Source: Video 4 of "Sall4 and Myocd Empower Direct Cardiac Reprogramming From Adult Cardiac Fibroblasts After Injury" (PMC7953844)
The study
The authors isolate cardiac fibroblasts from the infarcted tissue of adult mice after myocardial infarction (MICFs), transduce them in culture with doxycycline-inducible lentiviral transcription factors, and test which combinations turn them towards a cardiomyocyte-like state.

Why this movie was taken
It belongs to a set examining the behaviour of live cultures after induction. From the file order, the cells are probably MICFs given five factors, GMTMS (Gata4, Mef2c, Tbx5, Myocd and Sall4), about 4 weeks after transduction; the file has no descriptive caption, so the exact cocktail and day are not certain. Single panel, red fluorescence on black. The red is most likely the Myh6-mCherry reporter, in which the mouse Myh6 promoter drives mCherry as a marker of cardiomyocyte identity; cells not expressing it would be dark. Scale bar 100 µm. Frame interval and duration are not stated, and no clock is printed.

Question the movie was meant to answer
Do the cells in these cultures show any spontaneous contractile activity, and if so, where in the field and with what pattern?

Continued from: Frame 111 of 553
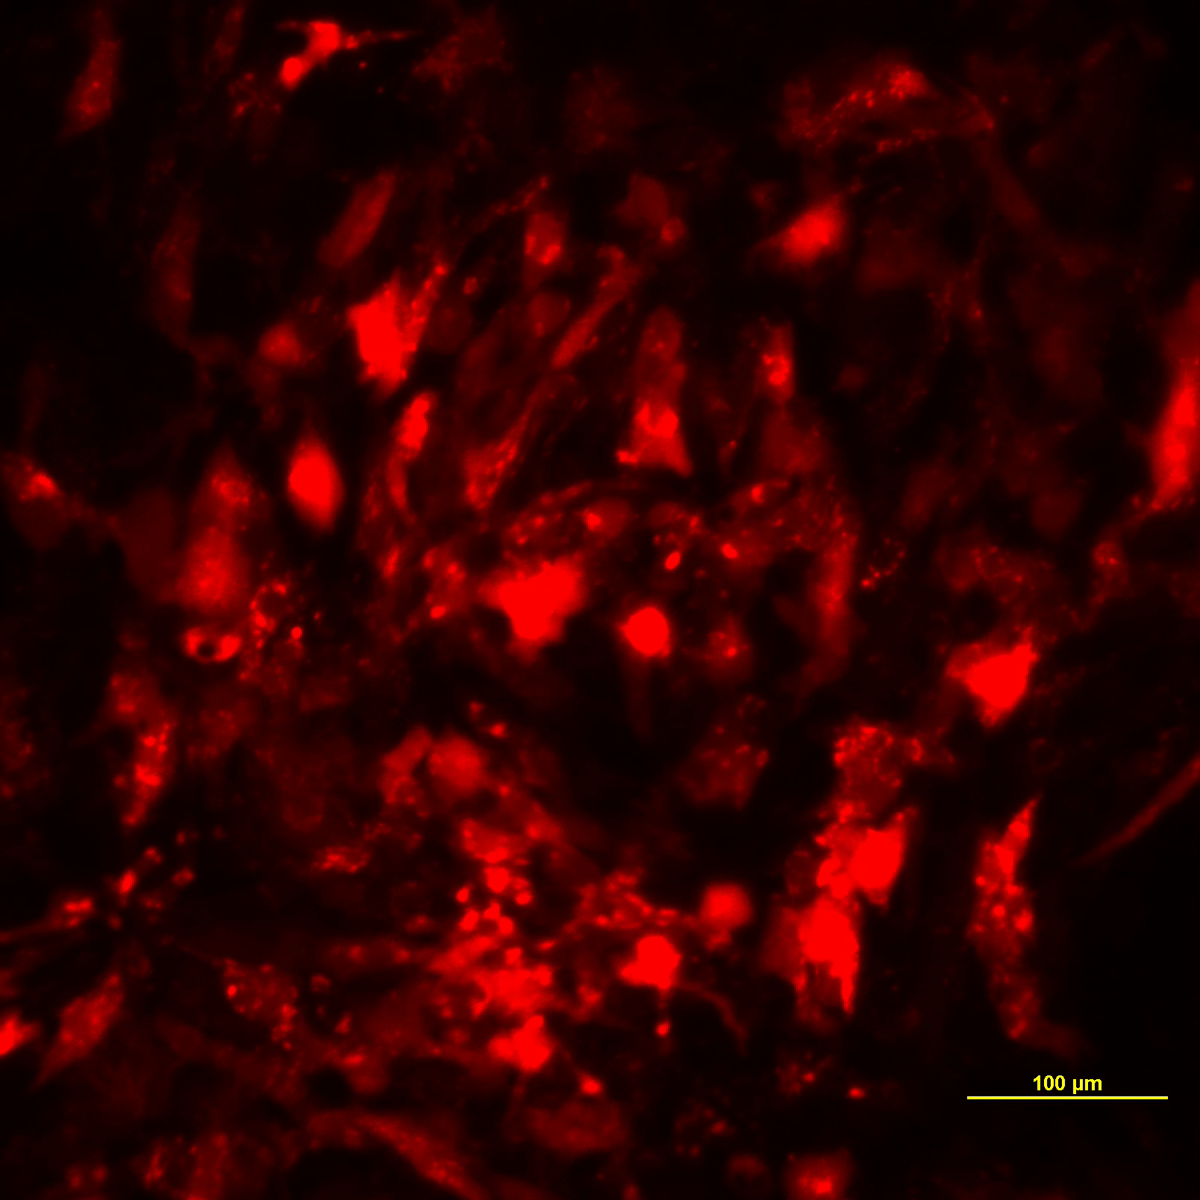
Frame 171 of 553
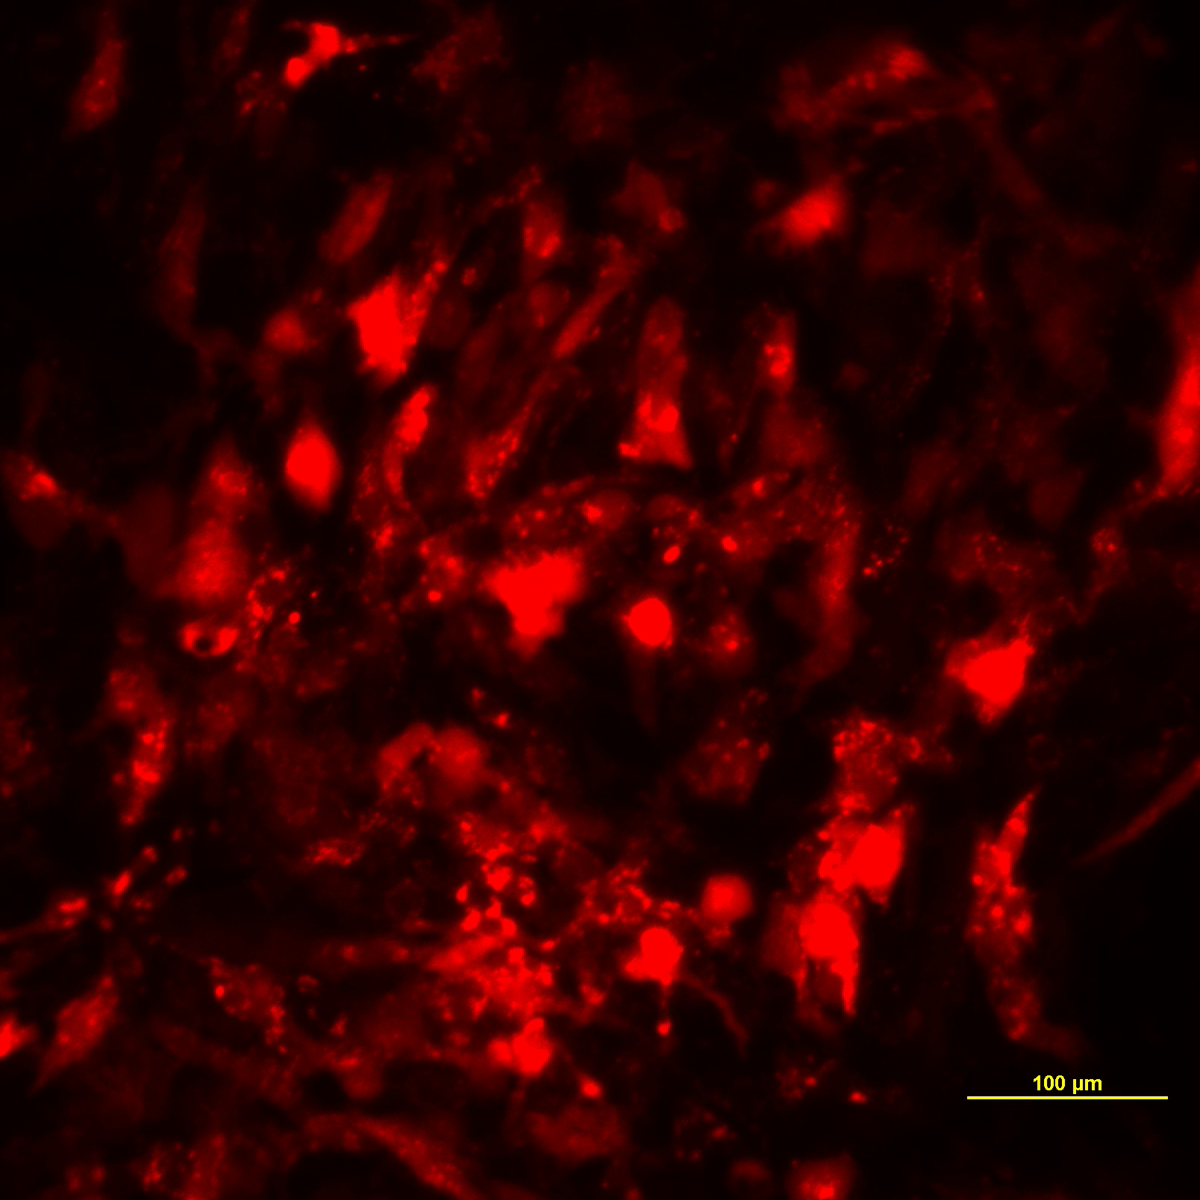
The layer finishes its second beat, rests, and then begins a third. Around frame 121 a last shortening of about 4% fades below and left of the large central bright cell. From about frame 130 to 157 most cells come to rest within 1-3 µm of their starting positions, and the upper-right bright cell climbs gradually as stretched cells and matrix recoil after myosin release.

By frame 167 the upper-left tissue shortens again by about 7%. The left oval cell jumps about 4 µm upward to lie about 6 µm above rest, and the bright cell at the upper-left edge is drawn about 4 µm sideways, while central and lower cells still hardly move. Recoil cannot carry the oval cell beyond rest, so the earlier part of its rise is probably recovery and the last step is the opening pull of a new beat.

The upper left leads for the third time, which fits a recurring source of activation at or beyond that margin. The rest before this beat was longer than before the second, so the source restarts after a variable delay, perhaps because spontaneous depolarizations or calcium releases vary; neither is measured here.

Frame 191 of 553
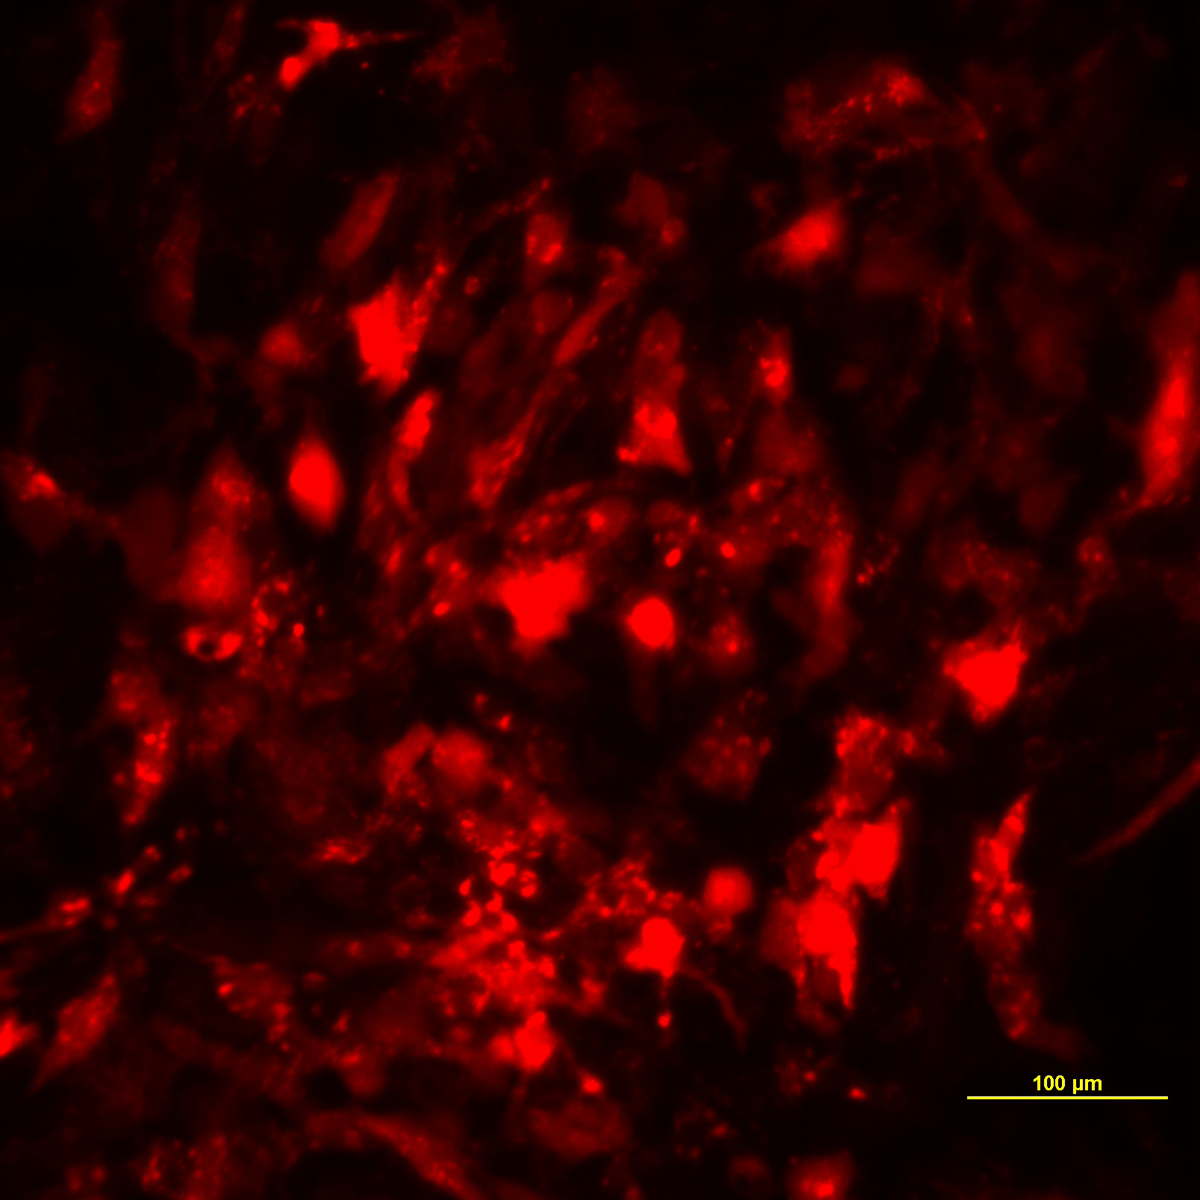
The third contraction sweeps from the upper middle into the right and lower layer. By frame 176 the upper middle and centre shorten by about 4-5%, drawing the upper-right bright cell about 5 µm inward and lifting the round central cell about 5 µm. By frame 185 shortening is strongest at the upper right (about 7%) and already reaches the lower right and the tissue left of the lower-middle cells (about 4-5%). The upper-right cell drops about 9 µm, the right-edge cell comes in about 5 µm and down by a similar amount, the lower-middle cells rise about 3 µm, and the round cell falls back about 5 µm as the pull on it shifts.

The order matches the earlier beats, so a convergence that moves across the layer is better explained by successive activation than by one fixed source. This time several regions shorten within one image. Spread may have been faster, or the coarse refresh may have caught the beat at a different moment.

Calcium-triggered myosin shortening remains the likeliest force, though calcium is not measured. Lower-left cells have hardly moved so far. Beats have now begun roughly 65-90 frames apart, which is recurrent and only moderately variable.

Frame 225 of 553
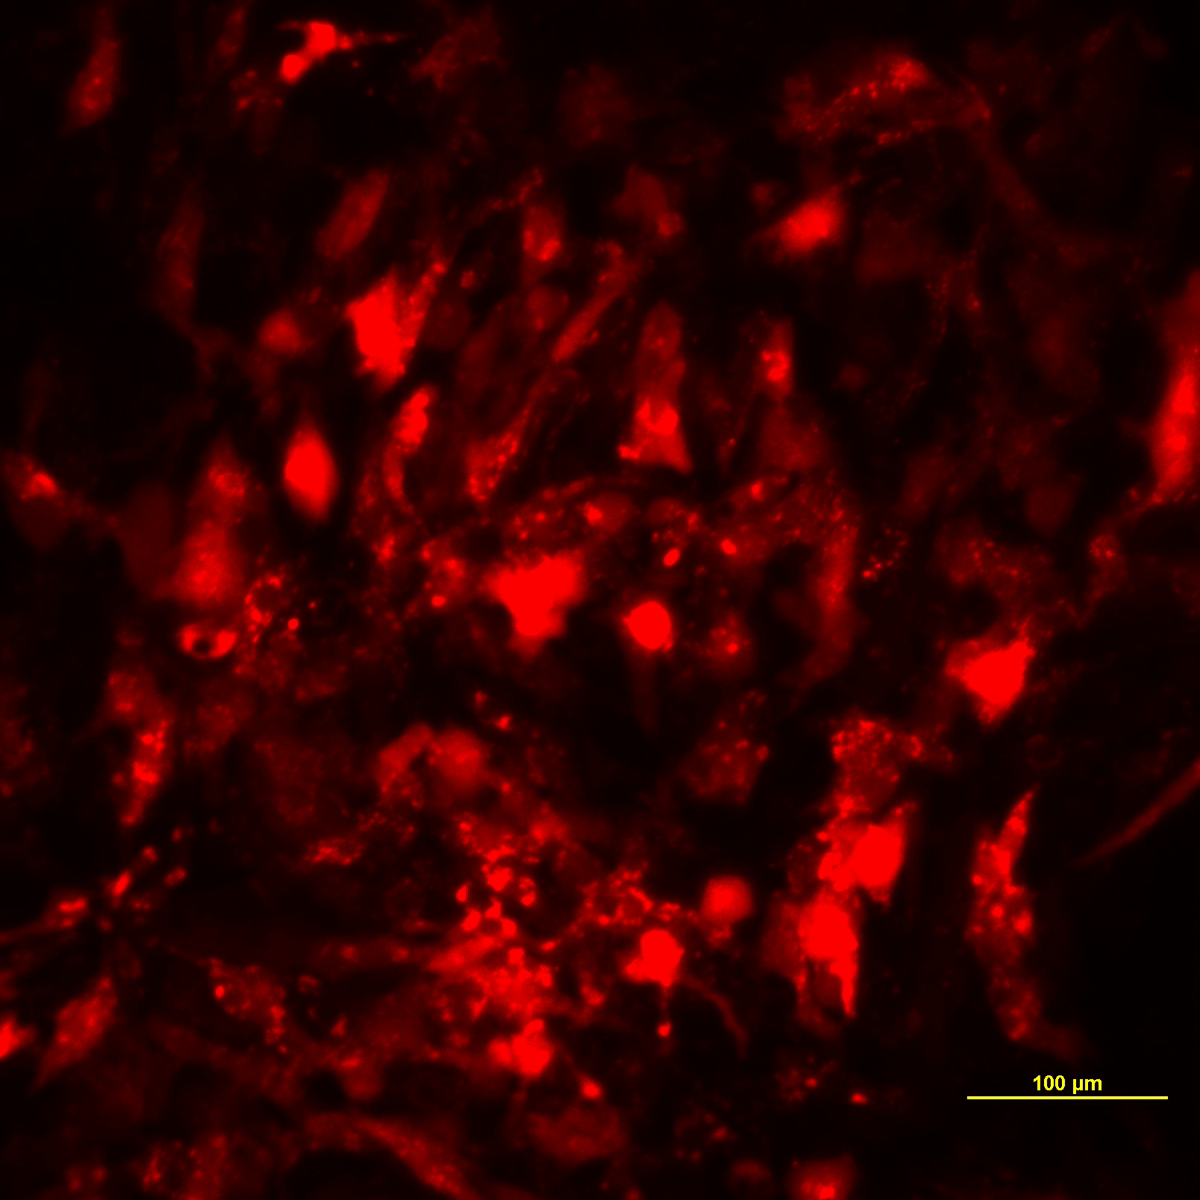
The third beat reaches its last stage, the layer rests, and a fourth beat starts in the upper left. By frame 195 shortening has fallen to about 3%, mostly below and left of the large central bright cell. The lower-middle cells drop about 8 µm, the round central cell about 5 µm and the left oval cell about 3-4 µm, while lower-left cells shift about 2 µm toward the centre. The dropping cells end 3-5 µm below rest. Cells in a viscous, adherent layer have almost no inertia, so elastic overshoot is unlikely and late shortening of the lower and left tissue is the better reading.

By frame 213 most cells lie within about 3 µm of rest. The upper-right bright cell has risen about 6 µm and right-edge cells have moved out about 5 µm, as expected from matrix recoil after myosin release.

By frame 222 the upper-left tissue has shortened again by about 5-6% and the oval cell has lifted about 3 µm above rest, while the rest of the layer is quiet. This is how the previous beats opened, and it comes about 55 frames after the last opening.

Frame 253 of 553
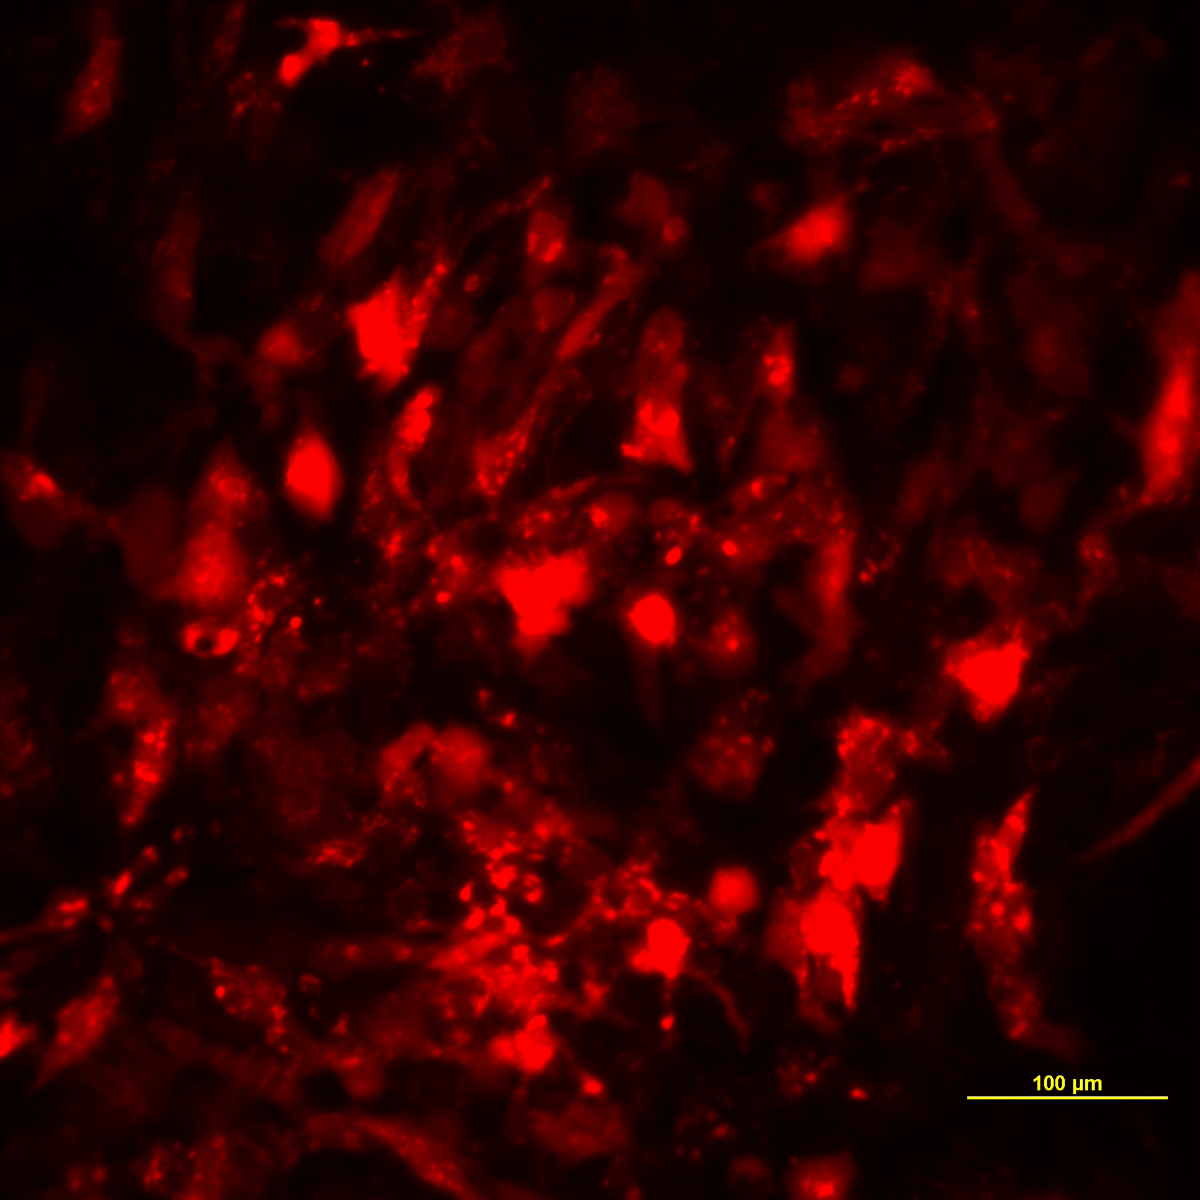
The fourth contraction travels from the upper layer to the right side. By frame 232 the upper-left and upper-middle tissue is shortening: the upper-right bright cell is pulled about 4 µm inward and the left oval cell about 3 µm further up. By frame 241 the upper middle, upper right and centre shorten by about 5-6% and the round central cell rises about 6 µm. By frame 250 the upper right, centre and lower right each shorten by about 4-5%. The upper-right cell swings about 6 µm outward and 4 µm down toward the right-hand focus, the lower-middle cells move about 3 µm right and 3 µm up, the right-edge cell comes in, and the round cell drops back about 4 µm.

Each region starts to let go as its neighbour takes over, so bright cells trace loops rather than straight pulls. That is the pattern expected when activation passes along connected cells and each calcium-driven shortening is brief. The cause of the hand-over is not visible: current through gap junctions or stretch of the next cells could both do it. Lower-left cells remain nearly still, as at this stage of earlier beats.

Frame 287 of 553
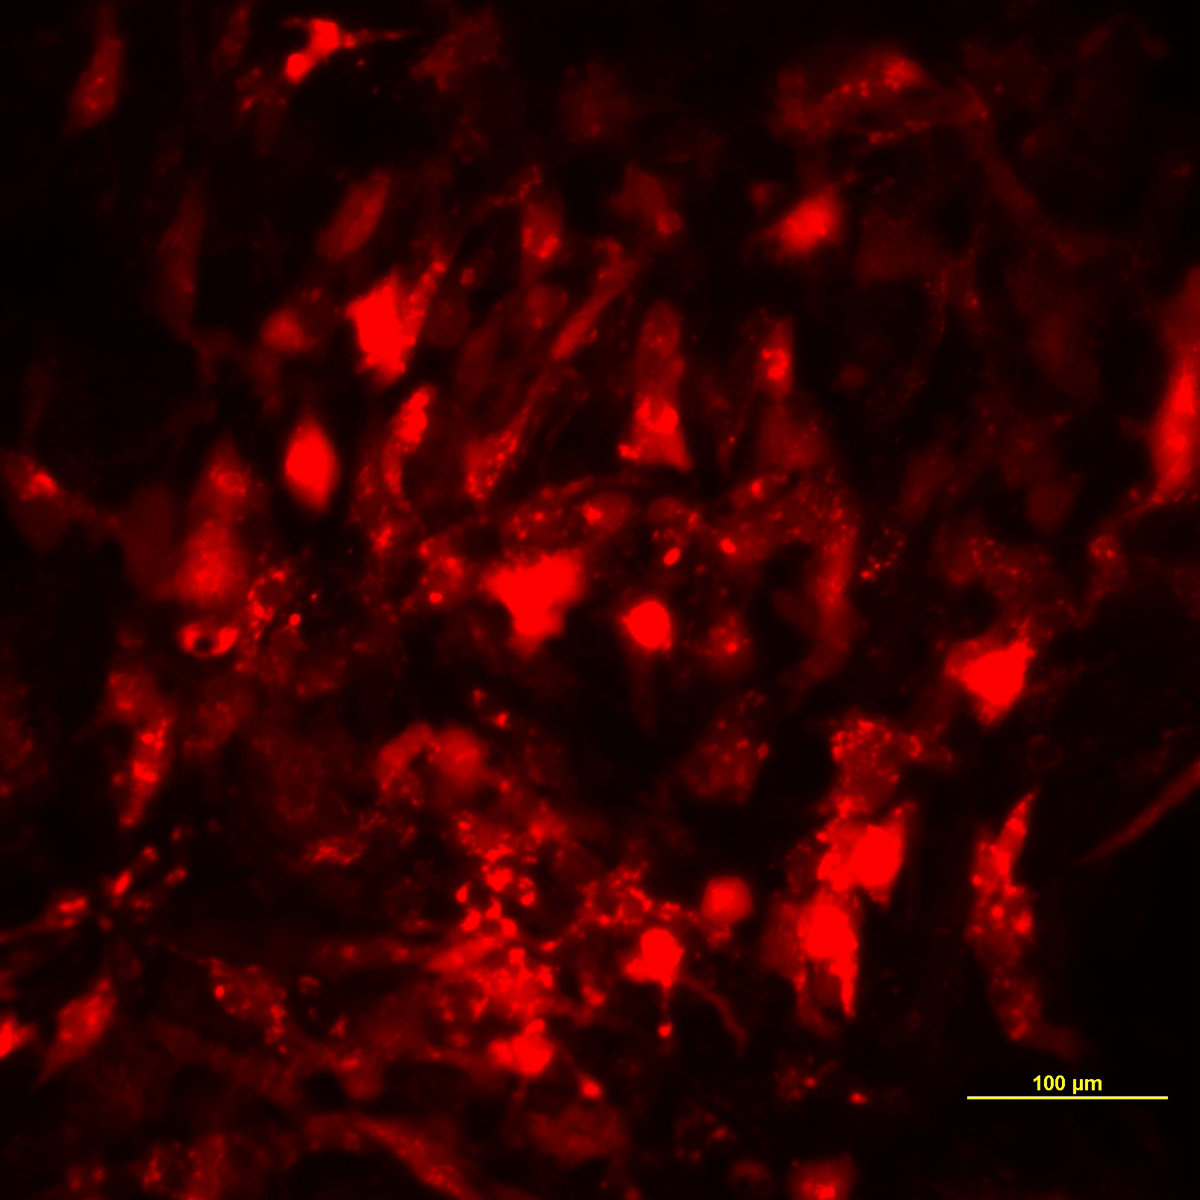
The fourth beat finishes in the lower and left tissue, the layer relaxes, and a fifth beat opens in the upper left. By frame 259 the tissue left of the lower-middle cells shortens by about 6%: those cells move about 5 µm left and 6 µm down, the round central cell and left oval cell each drop about 5 µm, and lower-left cells shift about 2 µm toward the focus. By frame 269 a weaker shortening of about 3% remains below and left of the large central bright cell. By frame 278 most cells are within about 3 µm of rest, so myosin has largely released and stretched matrix has recoiled.

The oval cell's rise therefore has two causes. It first returns to rest by frame 278. Then, by frame 287, it jumps about 7 µm above rest as upper-left tissue shortens by about 6%, while the cells above the upper-right bright cell are drawn about 4 µm inward. That second step is the opening pull of the next beat, not late recoil.

The upper left has led every beat seen so far, and this one opens about 65 frames after the fourth. A spontaneously active source near that margin is likely, though voltage and calcium are not measured.

